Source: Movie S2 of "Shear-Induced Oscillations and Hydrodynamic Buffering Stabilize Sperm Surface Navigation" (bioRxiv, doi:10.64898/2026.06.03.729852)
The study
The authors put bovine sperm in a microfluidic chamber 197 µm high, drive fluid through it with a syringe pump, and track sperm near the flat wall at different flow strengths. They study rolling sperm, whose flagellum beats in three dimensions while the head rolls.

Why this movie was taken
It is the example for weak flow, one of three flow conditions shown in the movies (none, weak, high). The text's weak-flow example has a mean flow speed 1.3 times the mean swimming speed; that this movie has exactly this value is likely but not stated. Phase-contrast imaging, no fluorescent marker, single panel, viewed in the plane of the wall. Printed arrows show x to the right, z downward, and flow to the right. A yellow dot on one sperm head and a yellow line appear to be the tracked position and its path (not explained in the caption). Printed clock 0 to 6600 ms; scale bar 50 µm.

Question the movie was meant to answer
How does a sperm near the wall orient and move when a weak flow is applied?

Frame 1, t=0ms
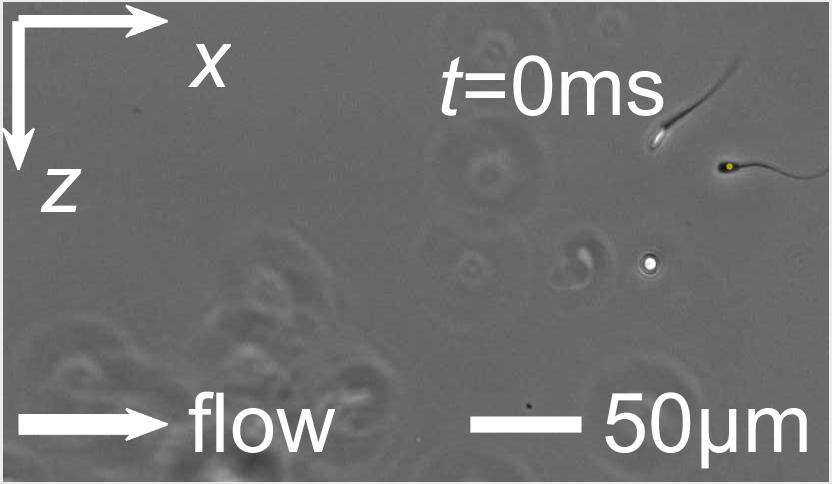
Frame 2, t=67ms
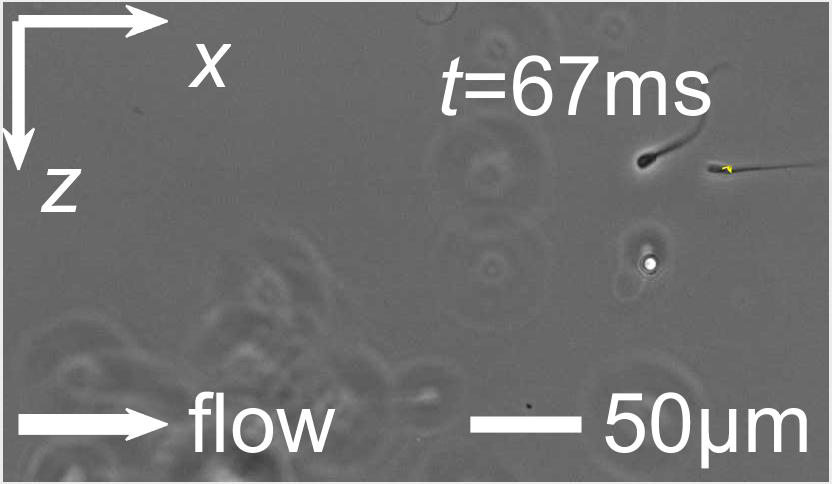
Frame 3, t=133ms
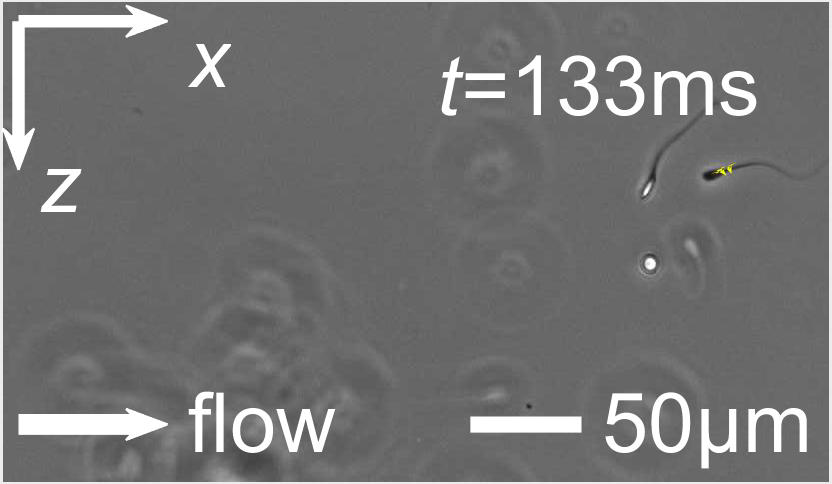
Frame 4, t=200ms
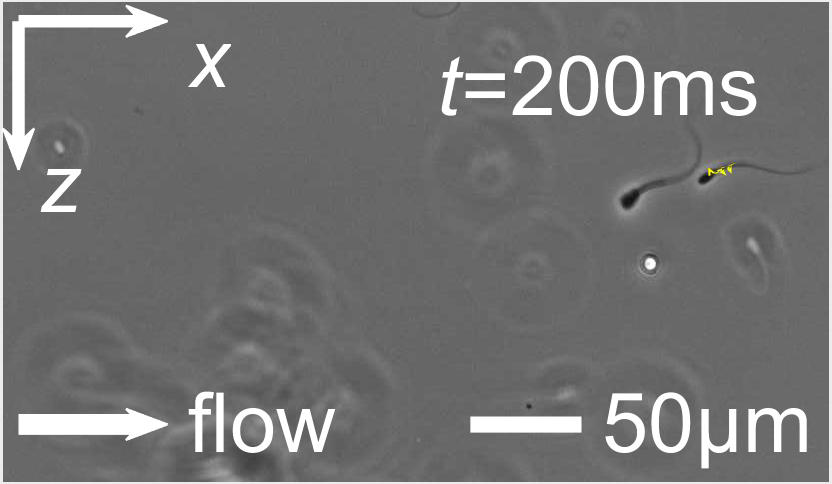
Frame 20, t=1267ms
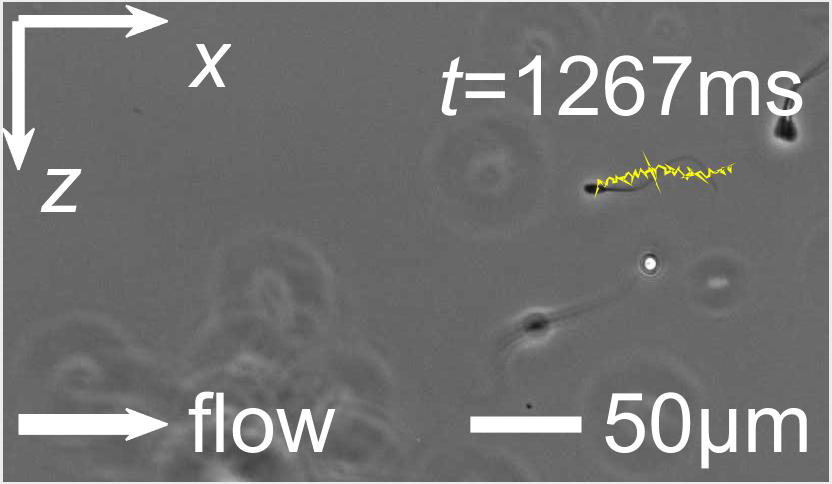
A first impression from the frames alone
All apparently single-tailed near-wall sperm move toward the same side (+z), whatever their heading. Frames show the tracked cell drifting to +z while facing upstream, and all five crosswise swimmers travelling to +z at roughly 100-180 µm/s. No focused single-tailed cell goes to -z. The only focused bodies going to -z are the two abnormal ones: the two-tailed swimmer and the drifter with processes at both ends. If the six cells were independent, a shared side would be fairly unlikely (about 3%). Inference: a chiral beat in shear gives cells a common sideways preference, and in weak flow they spread along a continuum from nearly upstream to nearly crosswise instead of forming an aligned and an unaligned group. The crosswise cells may be in a slowly turning or balanced state rather than having failed at rheotaxis. Entry bias, such as a cell source on the -z side, could also explain it.

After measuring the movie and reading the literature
Sperm in a current veer to one side
In a weak current all six normal-looking bull sperm followed on the wall headed to the same side, which the source paper already plots and models and which was first reported in 2014; one apparently non-rolling sperm in the strong-flow movie went the other way.

No flow-reversal or opposite-wall test exists in these movies, so the cause of the shared side is inferred; the side itself is measured.

In the weak-flow movie 6 of 6 single-tailed sperm in focus at the wall move to +z. The tracked cell faces upstream and slips sideways at only 11 µm/s. The other five swim almost straight across the current at 134-183 µm/s. Passive out-of-focus bodies run along x and, if anything, slightly to -z, so this is swimming and not a tilted camera. One focused swimmer goes upstream and to -z, but carries two flagella. With it the count is 6 of 7, chance 12.5%, so the clip alone proves little.

In the strong-flow movie 14 of 15 linked tracks also go to +z, and a mirrored control flips. I first took the exception for a tracking error. It is a real single-tailed cell, swimming slowly upstream and to -z for the full 3.05 s. Its head never flashes in 63 frames, while two rolling cells in the weak-flow movie do, so it apparently does not roll. The paper excludes such cells. Without flow there is no common side (about 2 against 4 cells).

The best explanation is handed turning at the wall balanced by shear alignment. The paper's zero-flow tracks form an anticlockwise pinwheel, and that turn takes an upstream heading to +z. Against it, only three of six free cells in the no-flow movie turn anticlockwise over their short tracks. The paper's own numbers also give me a steady heading of only about -12 degrees, reached in about 0.4 s, whereas the crosswise cells stay near 90 degrees for about a second. Differences between cells could explain that; five tracks cannot show it.

The paper already contains the finding. Its weak-flow tracks fan from upstream to crosswise on the +z side. Mean heading is negative and sideways drift positive at every non-zero flow, and the model gives that sign. Kantsler and colleagues reported the same for human and bull sperm in 2014, with beat chirality as cause.

The finding is real, correctly read and ordinary. What is left is a single non-rolling cell that goes the other way, worth a count of such cells with the flow reversed.

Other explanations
1) Entry or source bias: about 6%. Most crosswise cells enter from the -z edge and one clip cannot exclude it. Against: the same side in S3 (14/15), in Fig. 1b and in averages at all flows. 2) Chance: possible for this clip (0.031 to 0.125), about 1% given the paper's averages. 3) Tilted flow: under 1%; passive bodies run along x, slightly to -z. 4) Two groups (aligned and failed) rather than a continuum: undecided, about 30%. Fig. 1b has an upstream-side fan and a crosswise bunch with sparse tracks between; Fig. S3b at 2.0 is single-peaked. 5) Two-tailed and non-rolling cells go the other way by chance rather than because they lack normal handed rolling: undecided, one cell each, and the two-tailed cell does flash.

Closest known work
Nearest: PMC4031982 (Kantsler 2014, opened by keyword): human and bull sperm at flat walls, 0.2-9 per s, over 1000 cells per point, swim diagonally upstream with a mean transverse velocity attributed to beat chirality; includes flow reversal. Same effect and cause; they found the bull component weaker. PMC4804285 (opened by keyword): chirality and conical beat give the reorienting torque in human sperm. PMC8387022 (opened by keyword): rolling versus circling bovine sperm; no common-side passage in what I read. PMC4667638 (opened by keyword): planar, non-rotating 'slither' swimming of bull sperm at a surface, a lead for the S3 exception; no flow result in what I read. PMC6668461 (abstract only): E. coli shear transitions. Left as new: nothing on the shared side; only the single non-rolling S3 cell.

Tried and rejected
My first report called the S3 -z track a probable linking error; viewing it showed a real cell, so that is withdrawn. Automatic segmentation of the main movie was spoiled by the yellow track. Linker bias rejected with other seeds and a mirrored control. Camera tilt rejected. Stuck S1 cells appear by eye to rotate in opposite senses and were not used. S1 auto-tracks on clock text and a clump ignored. The head-flash check on S3 +z cells used straight-line positions and often lost the head, so it was not used; rolling controls are from S2.

